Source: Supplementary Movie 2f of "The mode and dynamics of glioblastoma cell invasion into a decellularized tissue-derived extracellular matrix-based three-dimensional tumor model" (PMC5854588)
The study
The authors make a 3D hydrogel from decellularized brain tissue of glioblastoma patients (pdECM, mixed 10:1 by volume with collagen), embed patient-derived glioblastoma cells grown as tumorspheres, and follow how cells leave the spheres and invade the matrix over up to 72 h.

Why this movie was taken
It is one of a set of close-up movies (2a-2f) used to look at migration at the single-cell level in pdECM hydrogel, with invading cells classed by the ratio of cell body to protrusion. No inhibitor is mentioned for this set. It is a single grey panel that looks like transmitted light, with no fluorescent marker; the paper says live imaging used an inverted Nikon Ti-E confocal microscope. The frame interval and total duration are not stated. The white bar is unlabelled; the related figure panels use 100 µm, so it is probably, but not certainly, 100 µm.

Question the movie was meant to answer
What shape do individual invading cells have, does it change over time, what protrusions do they form, and along what kind of path do they move?

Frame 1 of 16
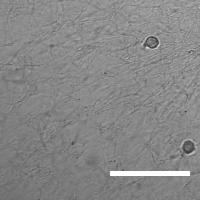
Two isolated glioblastoma cells sit in a fibrous gel of decellularized patient brain matrix and collagen, with no tumorsphere in view, so each must deal with the matrix without neighbours to pull on or follow. In other work, glioma cells in such gels typically extend an actin-driven protrusion, grip fibres through integrins and hyaluronan receptors such as CD44, then use myosin II to pull the cell body and its stiff nucleus through the pores, sometimes helped by proteases. Cells can also move in a rounder form, with weak adhesion and strong cortical contraction. The movie asks which form a single cell takes, whether it switches, and whether the fibres set its path.

At the start both cells are round, about 16 µm across if the bar is 100 µm, which suggests that cortical tension outweighs adhesion and spreading. The upper cell is not fully symmetric: a small bump projects from one side, toward nearby fibres, and could be a bleb, a young protrusion or the remnant of a retracted one. The lower cell has faint dark material beside it that may be a thin process or just matrix. Many fibres share an oblique direction, offering possible tracks. One frame cannot show whether either cell is migrating, resting, preparing to divide or dying.

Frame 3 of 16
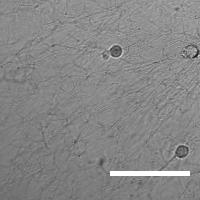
The upper glioblastoma cell is migrating behind a short leading protrusion. The bump seen at the start grows into a stubby, lobed extension, and the body follows it for about 45 µm (if the bar is 100 µm), at similar speed over both steps. The path lies within about 5° of the local fibres, so the matrix may be guiding it. The body stays round, so contraction is probably pulling it forward while the front grips the matrix. The lobes could be actin-driven or blebs; transmitted light cannot separate these.

The lower cell advances only about 10 µm, toward a long, thin, straight process running along the oblique fibre direction. The faint material first seen beside it was probably part of this process, coming into focus or extending. Slow movement with a long process suggests it is anchored and probing more than translocating.

A third cell enters behind the upper one, first with a tapered front, then rounder. All three head broadly the same way, which may reflect fibre alignment or dispersal from an unseen tumorsphere.

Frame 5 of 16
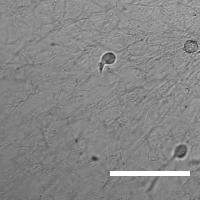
The upper glioblastoma cell pauses and re-aims. Its body first advances about 12 µm (if the bar is 100 µm) onto its lobed front, which shrinks to blunt bumps, then almost stops while a single pointed process, roughly 15 µm long, grows at a steep angle to the earlier path. The cell has probably let one front collapse and concentrated actin assembly in another that found better grip or space. Whether the body follows will show if this is a true turn.

The lower cell does the opposite: its body barely moves while its process lengthens past 50 µm, ending in a thicker tip, and the body tapers into its base. This supports probing, and the taper suggests tension along the process. In other work, glioma cells often extend first and pull the nucleus forward later.

The third cell stays round, shows a brief bump and drifts only about 6 µm sideways, so the shared heading noted earlier no longer holds.

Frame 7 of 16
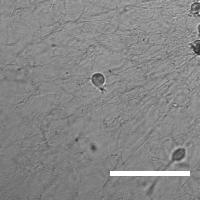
The upper glioblastoma cell has made a true turn: its body follows the pointed process, moving about 23 µm (if the bar is 100 µm) to near where the tip had been, while the process collapses to a small bump. It then slows to about 10 µm in the next step, rounds less completely and extends a short, fork-tipped process on a different side. This repeated cycle of extending, pulling in the body and choosing a new front suggests that polarity is short-lived, giving a winding path that crosses the main fibre direction. Myosin contraction probably drives the pull.

The lower cell moves only about 5 µm toward its process, whose tip stops advancing and broadens. Its body becomes oval along the same axis, supporting an anchored process under tension.

The third cell probably backs toward the field edge, then appears darker with small irregular projections, though another cell could have replaced it. Two more cells enter nearby, which fits dispersal from an unseen source but does not prove it.

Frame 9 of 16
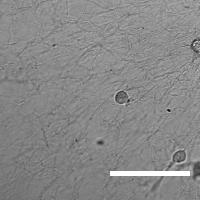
The upper glioblastoma cell repeats its cycle of extending, following and re-aiming. Its body moves about 25 µm (if the bar is 100 µm) in the direction of its fork-tipped process, while a broad, dark crescent appears just ahead, probably a spread front linked by membrane too thin to see. It does not pull into the crescent's centre; it veers sideways about 13 µm, and a short, stubby front now sits nearer some oblique fibres. A wide front may let it sample several grips, with the strongest setting the next turn. The body stays round, so its nucleus probably passes without much squeezing.

The lower cell gains little ground: its body shifts a few µm one way and then back. The thick end of its process holds its place, while a fine thread now reaches beyond it, either new growth or a thin tip coming into focus. The body is briefly pointed at both ends, then rounder, consistent with fluctuating tension against a held process.

A blurred cell enters beside it; the faint side band seen earlier may be that cell's process. At the edge, both newcomers leave view, and the cell that stays holds fine spikes in both frames.

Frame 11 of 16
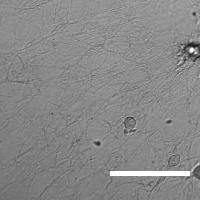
The upper glioblastoma cell speeds up while keeping its round body. It first moves about 16 µm (if the bar is 100 µm) in the direction of its stubby front, then about 22 µm after a new thin process, ending near where that tip had been. That process is replaced by a wide, two-lobed front. The path again crosses the oblique fibres, by roughly 45-70°, so nearby tracks do not dictate every turn; local grip probably matters more here.

The lower cell now gains ground, about 8 µm toward its process, most of it while the body is spindle-shaped. In the same frame the process carries a spindle-shaped swelling with a fine tip beyond it, then looks thin again, partly through a focus change. Cytoplasm may be moving into the process; in other glioma cells a swelling there marks the centrosome advancing before the nucleus (PMC5293275).

At the edge, the spiked cell is joined by another. Fibres appear to converge on the pair, then a thick, bright-centred mass with a dark rim and ragged fringe takes its place. The cells may be contracting, spreading and gathering matrix. A rounded cell off the focal plane would give the same bright centre, and clustering or death also remain possible.

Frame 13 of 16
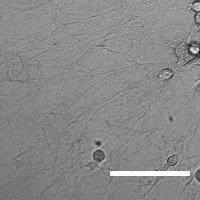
The upper glioblastoma cell switches to a faster, straighter run, moving about 29 µm in each step (if the bar is 100 µm). It forms one dark, pointed protrusion, and the body then passes that tip and puts out a new forked front on the same side, so polarity now outlasts a single cycle. The body stays round. The run lies within about 10° of the local fibres, as the cell's first steps did, and is faster than the crossing between them, so tracks may help once its front aligns with them.

The lower cell gains only about 2 µm. Its body tapers more sharply into its process, consistent with tension without release.

The edge mass extends a ragged front along straightened fibres. A separate cell with a tapered front then appears near where that front ended, while a broad, thin-edged region with a concave border remains behind. A cell probably left a living, matrix-pulling cluster, making death of the whole mass less likely, though the separation itself was not captured and the cell could have come from another depth. Two more round cells come into view beside the mass.

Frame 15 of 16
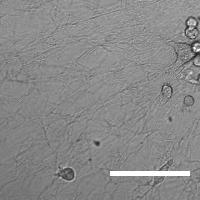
The upper glioblastoma cell keeps its run for one more step, about 31 µm (if the bar is 100 µm), then slows to about 18 µm and turns. Its body reaches roughly where the last stubby front had been, and several short spikes now sprout from one side. The body narrows toward them into a teardrop, so the cell is again sampling several grips.

The lower cell changes most: after fading from focus, it reappears as a spindle at least 35 µm long, lying along its old process. The round body is reduced to a small rear bulb, and a wide part fills the stretch of process that had swelled before. Cytoplasm, and perhaps the nucleus, has probably moved into the held process, as expected if long-standing tension finally draws the body forward, though the bar hides part of it.

The cell near the edge mass moves about 20 µm away, rounding and then spreading a faint fan ahead. A thin strand briefly links it to the mass's dark, cable-like edge, supporting recent detachment, though it could be stretched matrix. The mass keeps its concave border, suggesting sustained contraction between anchors. More cells arrive around it: two round ones press together above, and another round one comes in from the edge below, so dispersal into this field is increasing.

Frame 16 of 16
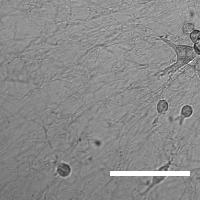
The glioblastoma cells end the movie using different migration modes in the same matrix. The upper cell pauses: its body shifts only about 7 µm (if the bar is 100 µm) and rounds up, and its spikes fade to a few short remnants close by, so none of those grips has yet produced a strong pull. The lower cell stays spindle-shaped. Its rear bulb shrinks to a thin tail in nearly the same place while the part lying in the leading process looks thicker, suggesting more cytoplasm has moved forward, though sharper focus contributes.

The cell near the edge advances about 20 µm, replacing its fan with a thin, fork-tipped process. A faint trail behind it may be a retraction fibre or pulled matrix. Its round neighbour moves about 13 µm behind a new process.

The edge "mass" now looks more like one flattened, multipolar cell touching round ones; its concave edge between two long arms fits cortical tension between adhesions, so its cable-like edges were probably its own borders.

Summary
Glioblastoma cells in this gel move by extending a protrusion, gripping the matrix and bringing the body forward, probably by actin assembly at the front and myosin contraction behind. They differ in how soon the body follows. Frame interval is unknown, so times are frame numbers and distances assume a 100 µm bar.

The upper cell repeated the cycle quickly: it advanced (1-4), paused and re-aimed (5), turned (6-10), ran faster and straighter (12-14), then turned and rounded up (15-16). It ended about 195 µm from its start after a path of roughly 280 µm.

The lower cell held a process over 50 µm long by frame 5 while its body gained only about 25 µm by frame 13. The process swelled briefly at frame 10. By frames 15-16 the cell was a spindle lying along that process.

From frame 2, other cells entered at the edge, most of them after frame 12. A flat region with a concave border appeared at frame 13 and was clearly a spread, multipolar cell by frame 16. A neighbour moved away behind its own process (13-16).

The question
The movie answers partly. Shape is cell-specific and can change. The upper cell kept a mostly round body with short, replaceable protrusions: pointed, forked, lobed or broad (frames 5, 7, 9, 13). The lower cell went from a round, then oval body with one long process (2-13) to a spindle (15-16), a clear change in body-to-protrusion ratio.

Paths also differ. The upper cell first ran along the local fibres (1-3, within about 5°), crossed them steeply (6-11), then followed them again (11-14, within about 10°). Its steps were 21-31 µm along the fibres and 10-24 µm while crossing, so alignment may speed it but does not fix its course. The lower cell crept along its process, parallel to the fibres. Speed per hour, blebs versus actin-driven fronts, and out-of-plane movement cannot be judged, and the bar hides part of the lower cell late on.

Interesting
A round body moved fast behind adhesive-looking protrusions, mixing amoeboid and mesenchymal features. The pores may be wide enough that the nucleus needs little squeezing. In brain slices, glioblastoma cells mainly pull at the leading edge through integrins and CD44 rather than moving by blebs (PMC11082118), which would fit. The shape is clear; the mechanism is not. Label actin and the nucleus, inhibit ROCK or Arp2/3, and vary gel density.

The lower cell's process tip stayed within about 15 µm from frame 5 to 16 while its body eventually moved into the process. A stable anchor may have held tension until resistance at the nucleus or rear gave way. In companion movie 2a, a round cell likewise held long processes for several frames before what is probably the same cell appeared well along one of them. Confidence is moderate, since focus changed. Track the nucleus, centrosome and fibre displacement, and cut the process with a laser.

One cell spread wide, with a concave edge between long arms, touching round cells. It could be a more contractile tumour cell state, a leader, a non-tumour cell, or a cell at a stiff gel boundary. The shape is clear; its identity is a guess. Stain for tumour and stromal markers, and image its depth.

